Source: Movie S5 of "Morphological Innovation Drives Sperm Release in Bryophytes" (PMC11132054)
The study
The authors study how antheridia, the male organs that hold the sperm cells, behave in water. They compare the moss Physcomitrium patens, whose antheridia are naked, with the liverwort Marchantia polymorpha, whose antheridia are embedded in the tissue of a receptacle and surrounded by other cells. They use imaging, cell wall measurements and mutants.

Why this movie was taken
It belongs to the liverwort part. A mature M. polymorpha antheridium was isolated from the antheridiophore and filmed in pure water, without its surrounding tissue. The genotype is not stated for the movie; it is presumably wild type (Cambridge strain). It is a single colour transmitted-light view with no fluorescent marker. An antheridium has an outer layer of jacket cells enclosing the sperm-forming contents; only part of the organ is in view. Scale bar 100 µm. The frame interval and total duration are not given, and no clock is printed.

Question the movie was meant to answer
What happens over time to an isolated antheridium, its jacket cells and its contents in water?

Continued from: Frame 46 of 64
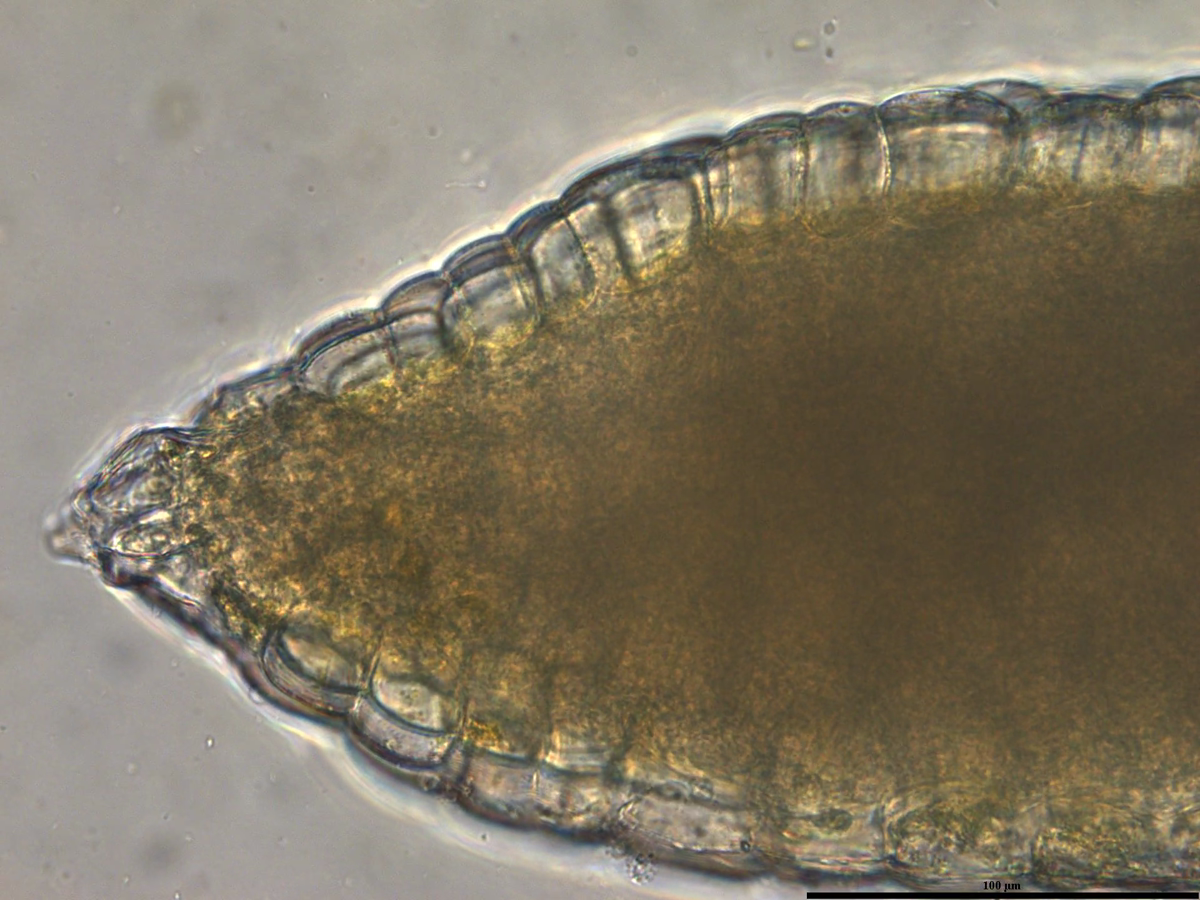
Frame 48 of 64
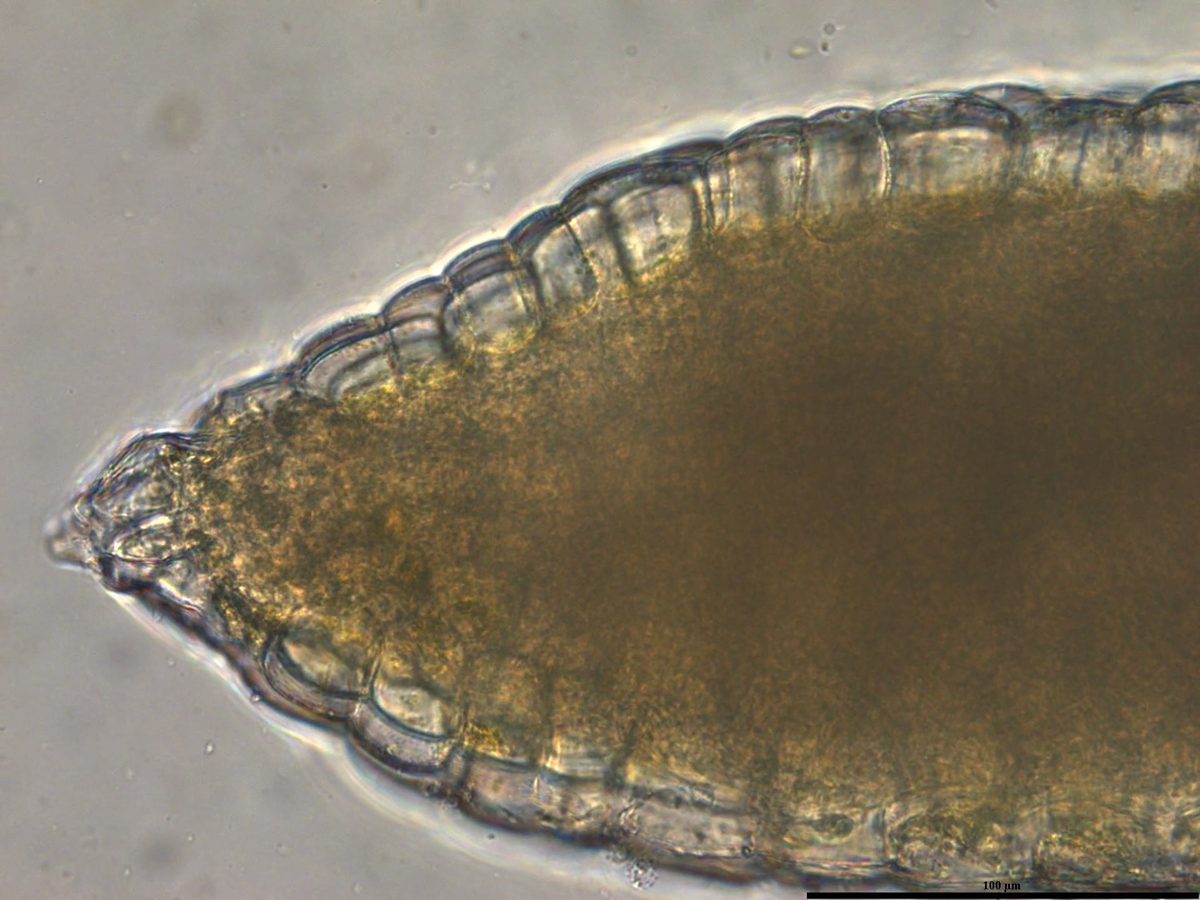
The antheridium continues its sideways slide a little faster, moving about 1.3 µm in two frames. Both flanks, the tip and the contents again move the same distance to within about 0.15 µm, so the organ keeps its width. The thread in the water nearby stays almost in place, so the organ is moving and the field is not. The granular contents travel with the jacket at the same rate and do not stream toward the tip, as expected if the sperm mass is held firmly inside a closed wall.

The jacket cells keep their depth, side walls and bulging outer walls, so they are probably still turgid. Their rounded inner ends stand out somewhat more clearly against the contents than at the start, which a slight roll or tilt of the organ could produce. The visible tip remains shut and no sperm lie outside it.

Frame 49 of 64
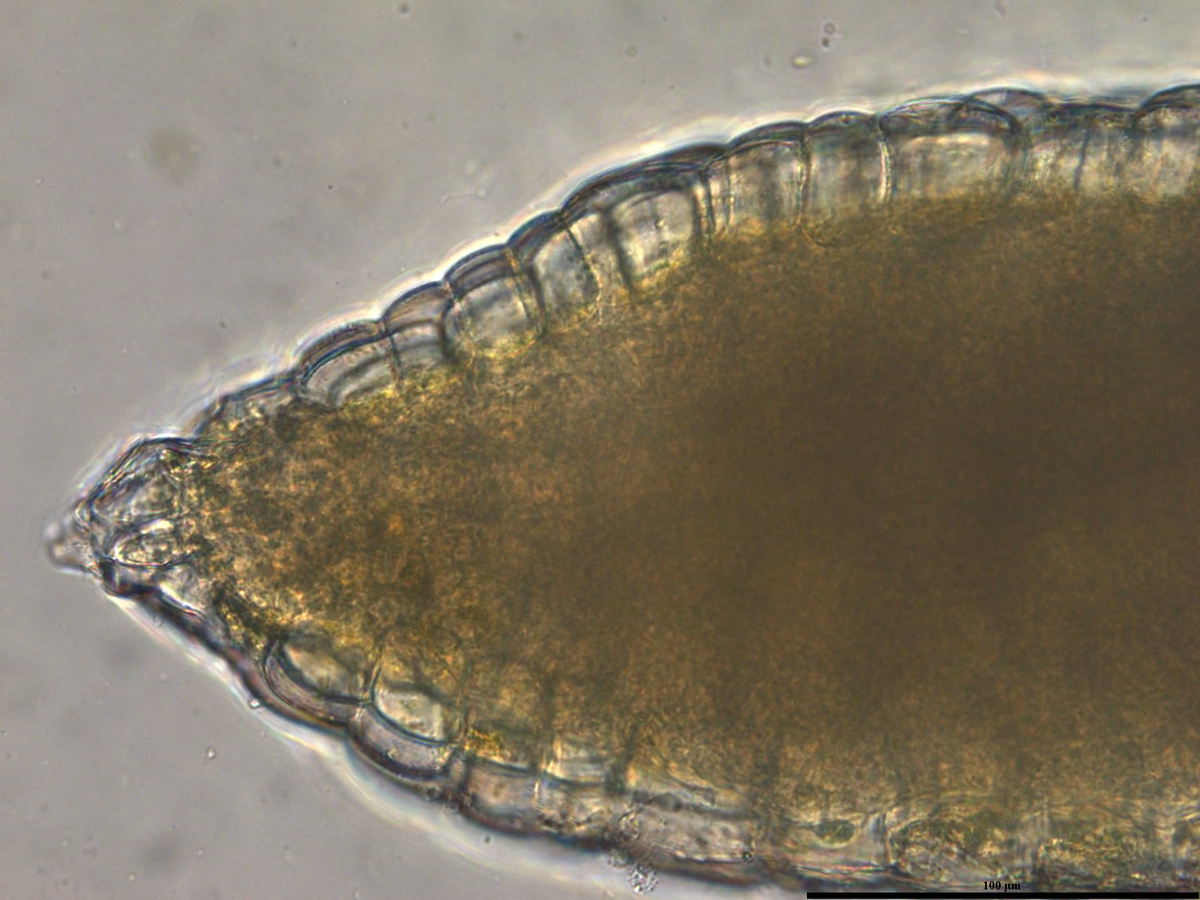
The antheridium makes another abrupt sideways step, moving about 1.2–1.4 µm in a single frame, as far as it moved over the previous two. The tip, both flanks and the contents all take part, and the flanks differ by only about a quarter of a micrometre, so the organ is displaced with almost no change of width. The jacket cells keep their depth, side walls and bulging outer walls and are probably still turgid.

The sperm mass moves with its jacket and shows no flow toward or away from the tip. Its deeper texture looks a little softer, which a slight change in focus or tilt during the movement would explain.

The thread outside the jacket now moves as well, by about 2 µm and broadly in the organ's direction, although it had hardly followed until now. A disturbance of the water that carries both is therefore possible for this step. No sperm are visible outside.

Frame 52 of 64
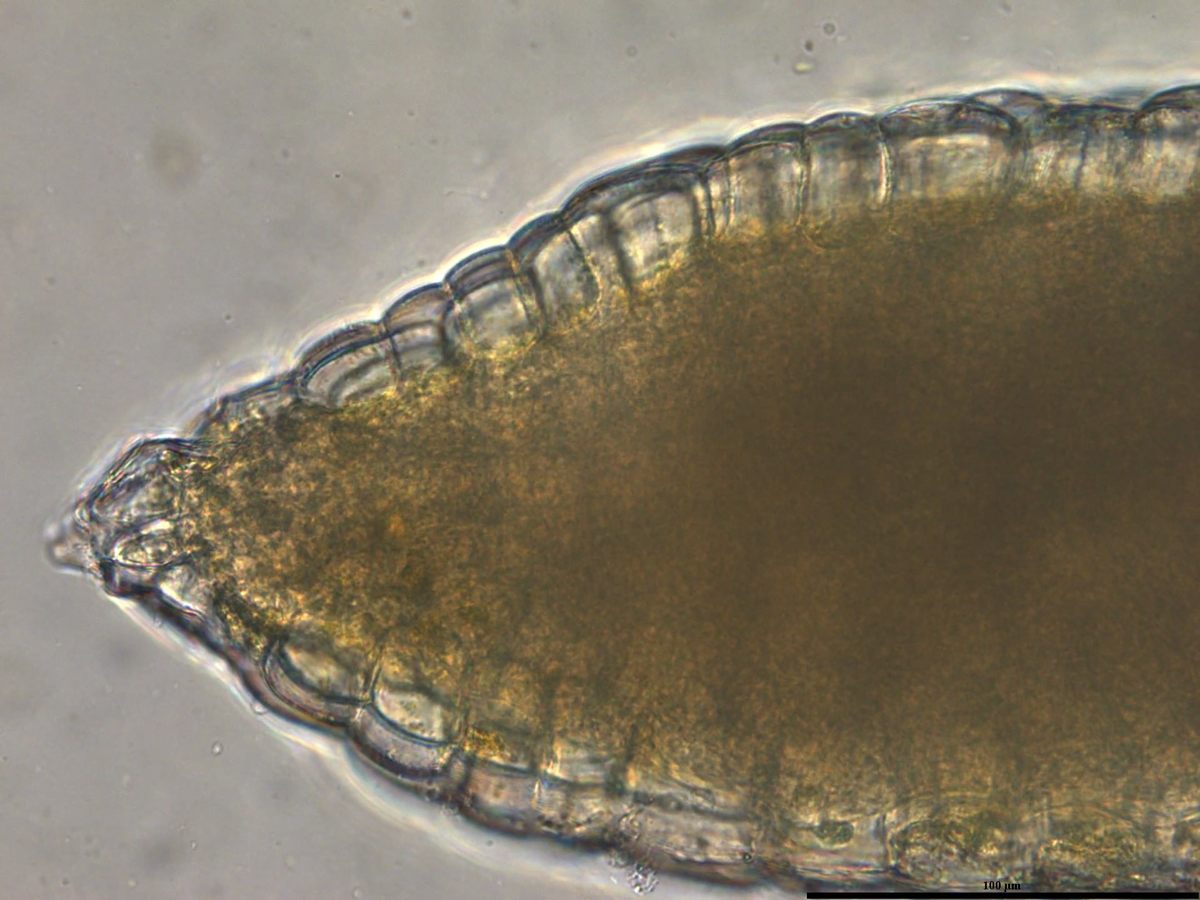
The antheridium comes to the end of its sideways slide and starts to move back. The tip, flanks and contents advance together by about another 0.8 µm to frame 51, then all reverse by about 0.6 µm in the last step. The organ slows, stops and turns as one body, which fits an external nudge or a roll that is now relaxing and gives no sign of a collapsing interior. The thread in the water beside the jacket shifts by less than 1 µm.

The contents remain packed. Granules near the tip keep their places in the jacket, and the fine texture deeper in does not change from frame to frame more than it did before the slide began, so there is no evidence that the sperm have begun to stir or flow. The slightly smoother look of the deep mass is better explained by a small change of focus or tilt. The jacket cells still bulge and keep their depth, so they have probably kept their turgor. No opening or released sperm are visible.

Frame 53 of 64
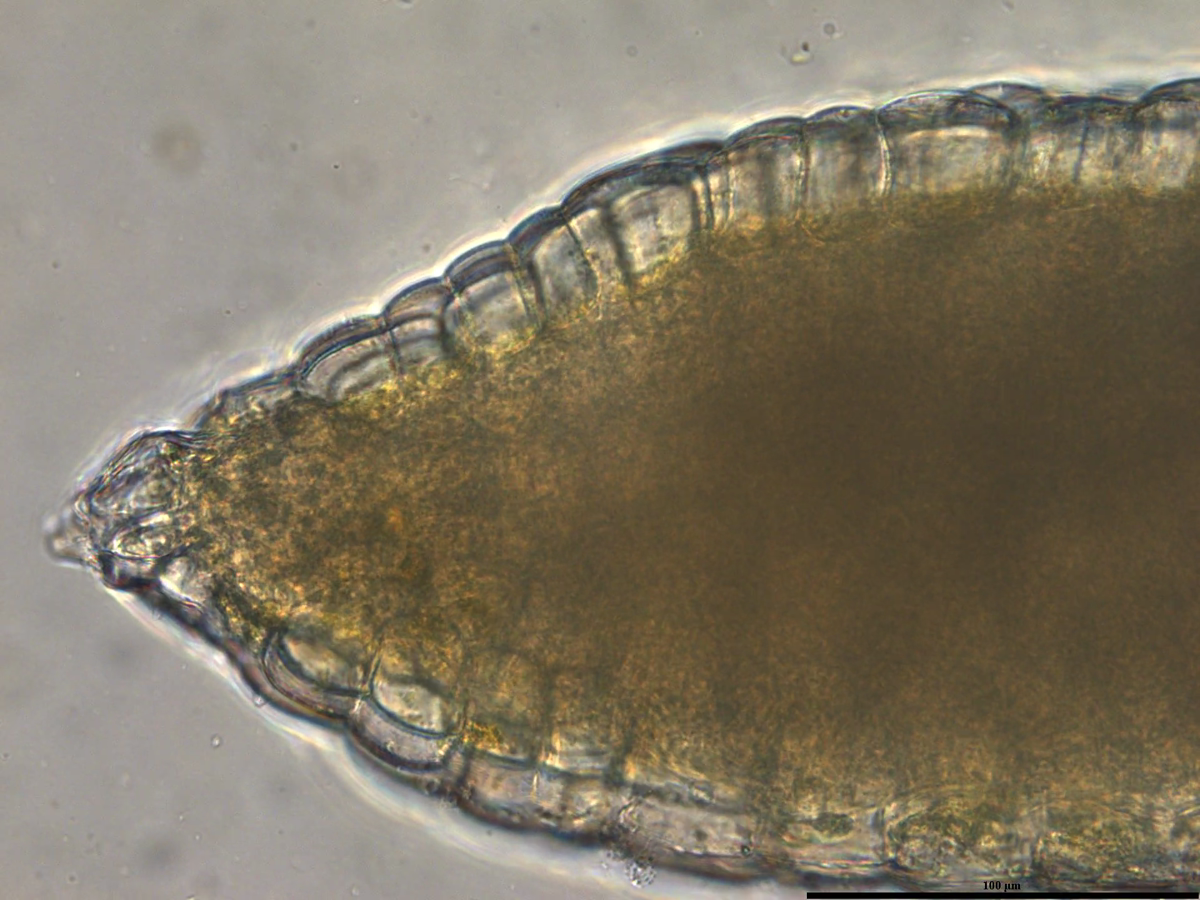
The antheridium moves back in one abrupt step. The tip, both flanks and the contents all return by about 1.7–2.0 µm in a single frame, so the organ reverses its sideways displacement without widening or springing open.

A return shared by every part of the organ is not the elastic rebound of an emptied or refilled sac, which would move the two flanks apart. The thread in the water beside the jacket moves the same way by roughly 2 µm, so a movement of the surrounding water may carry both, and a roll of the loose organ back toward its earlier resting position is also possible.

The jacket cells keep their depth and bulging walls, so they have probably kept their turgor. The fine texture of the sperm mass matches less well across this one step, but so does that of the jacket cells, which points to the jump itself and gives no evidence of sperm movement. The tip stays shut, with no traceable flow and no sperm released in view.

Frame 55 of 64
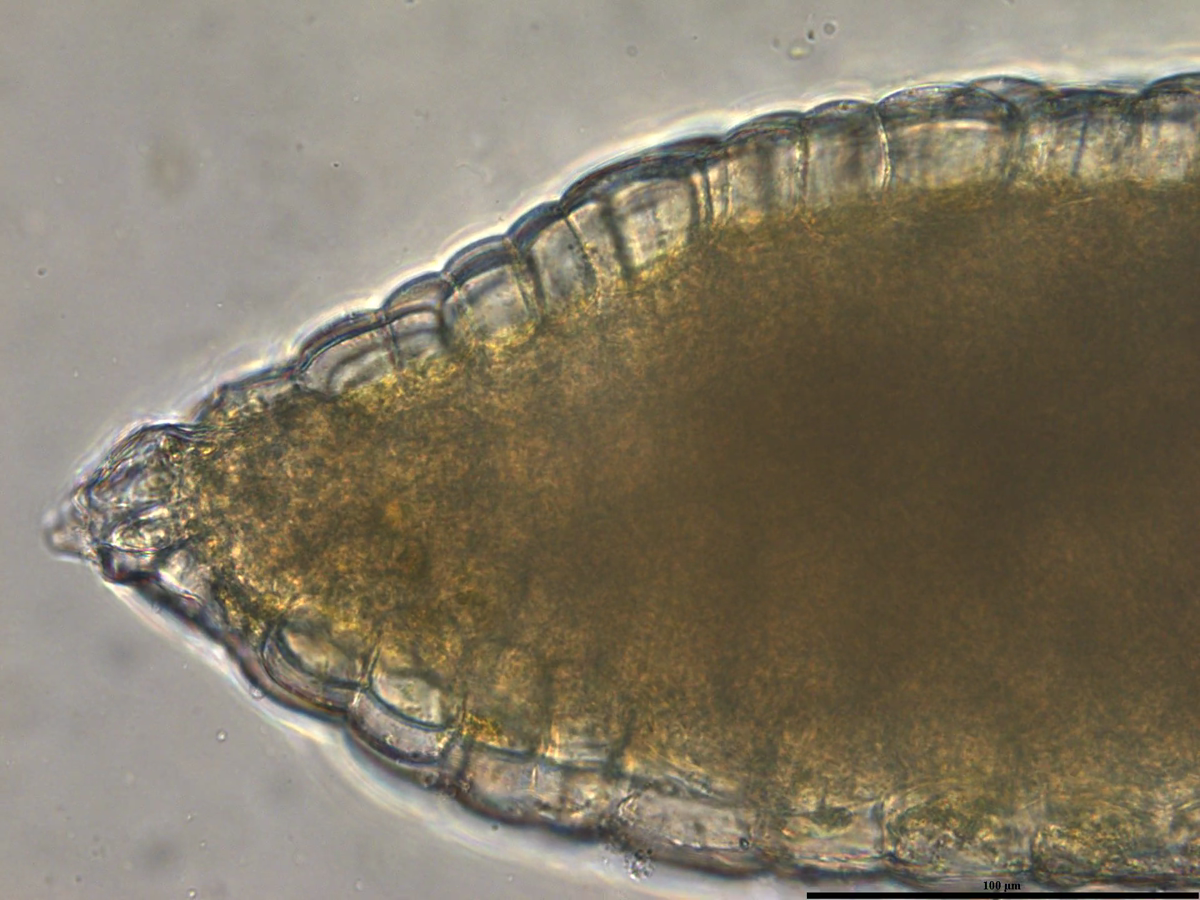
The antheridium keeps sliding back as one body and does not change shape. Over these two frames both flanks, the tip cells and the contents all shift the same way by about 1.6–1.9 µm. The flanks agree to within about 0.15 µm near the tip, so the organ is neither swelling nor narrowing. Passive rocking or sliding of the unanchored organ explains this best. Nearby particles do not all follow, and one blurred particle drifts the opposite way, so a uniform shift of the whole view is unlikely. The pace is now falling after the abrupt step before it, as expected if the organ is settling back toward rest.

The jacket cells keep their depth, side walls and bulging outer walls, so they are probably still turgid. The sperm mass near the tip travels with the jacket and does not flow past it. The visible tip stays shut and no sperm are released in view.

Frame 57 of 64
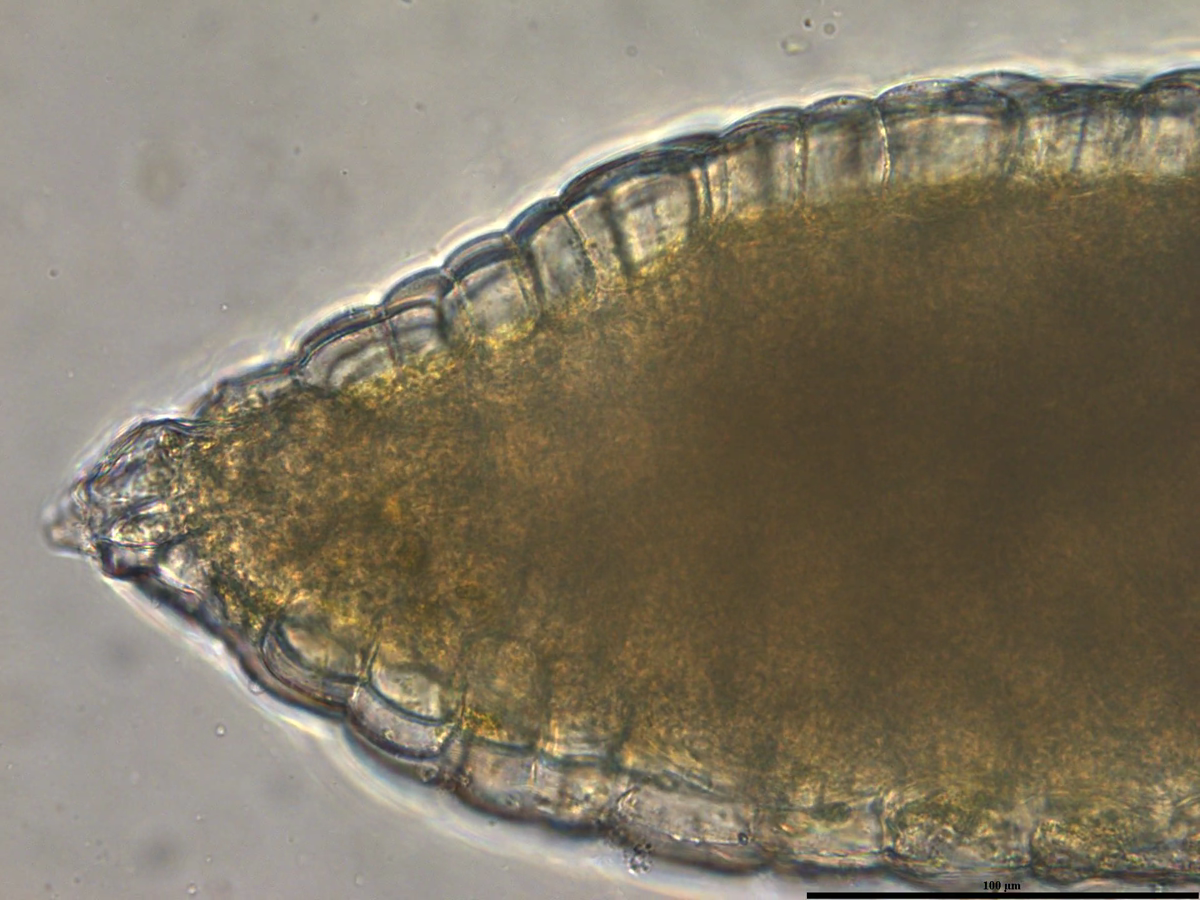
The antheridium keeps drifting as a whole and stays closed. The tip, the jacket cells on both flanks and the nearby contents all move in the same direction by roughly 1–2 µm, continuing the earlier shift. Because the flanks move together, the organ is neither swelling nor narrowing measurably. Several particles in the water and the debris on one flank move the same way, so a slow current or shift of the preparation probably carries the organ. Nothing here requires force from its own cells.

The jacket cells keep their depth, side walls and bulging outer walls, which fits turgor still balanced by wall tension. Granules near the tip keep their arrangement, so the sperm mass is not being pushed into the tip. Farther in, its texture still looks soft and finely streaked; sperm stirring locally is possible, but defocus is as likely. With few frames left, no opening or release has appeared in view.

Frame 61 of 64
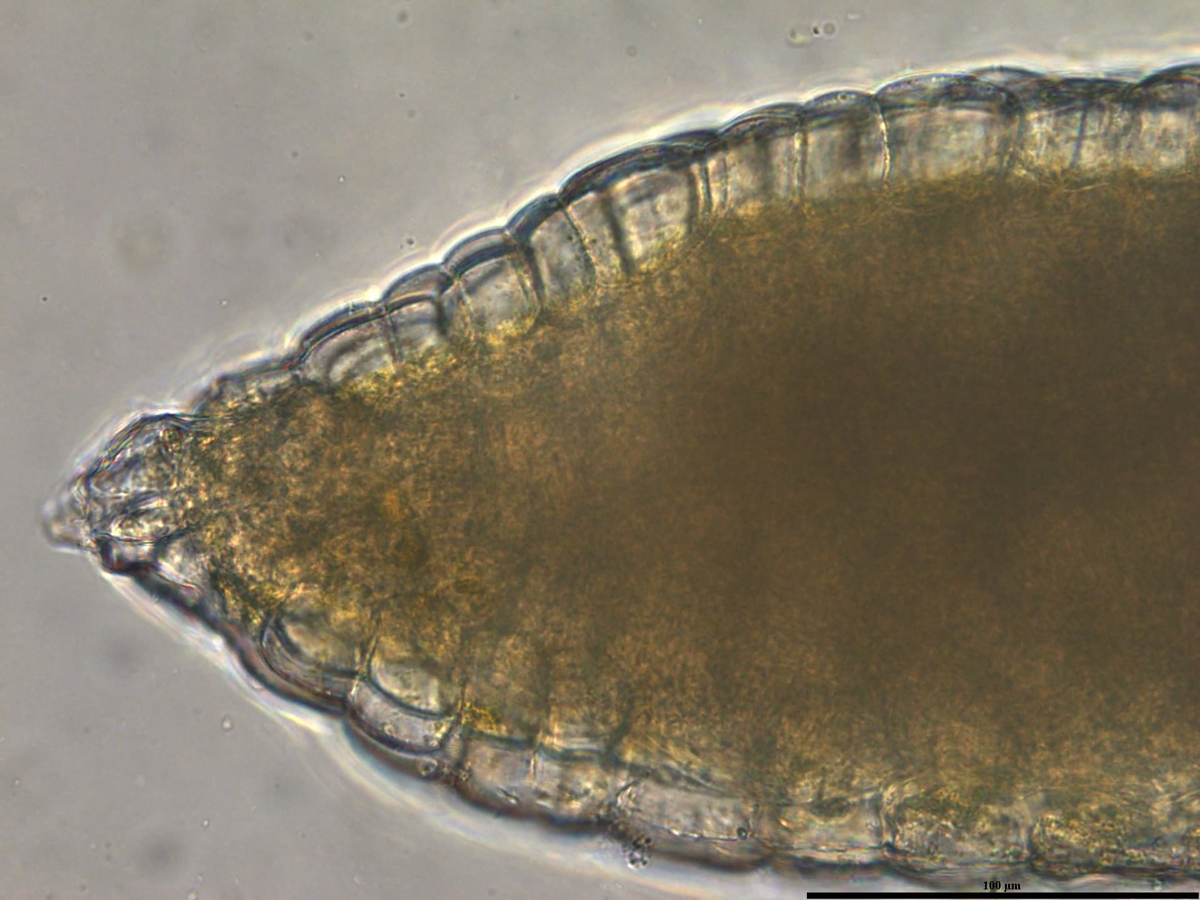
The antheridium remains closed, and its jacket continues to hold the sperm mass. The organ is still easing back toward its starting position: the tip, both flanks and the contents move together by about 1.1–1.4 µm over four frames, more slowly than before. This decelerating return fits a loose organ settling after a roll or nudge. Particles in the water drift in differing directions, so no single current accounts for it.

One flank lags the other by about 0.3 µm near the tip, while nearer the base the two flanks agree more closely. A difference that small and that local is more likely to reflect a slight roll or tilt than a change in the volume of the contents.

The jacket cells keep their depth, side walls and bulging outer walls, so they have probably kept their turgor. Granules behind the tip keep their arrangement and none enter it. Without surrounding tissue, water has so far produced no visible rupture or discharge, although the unseen part could differ.

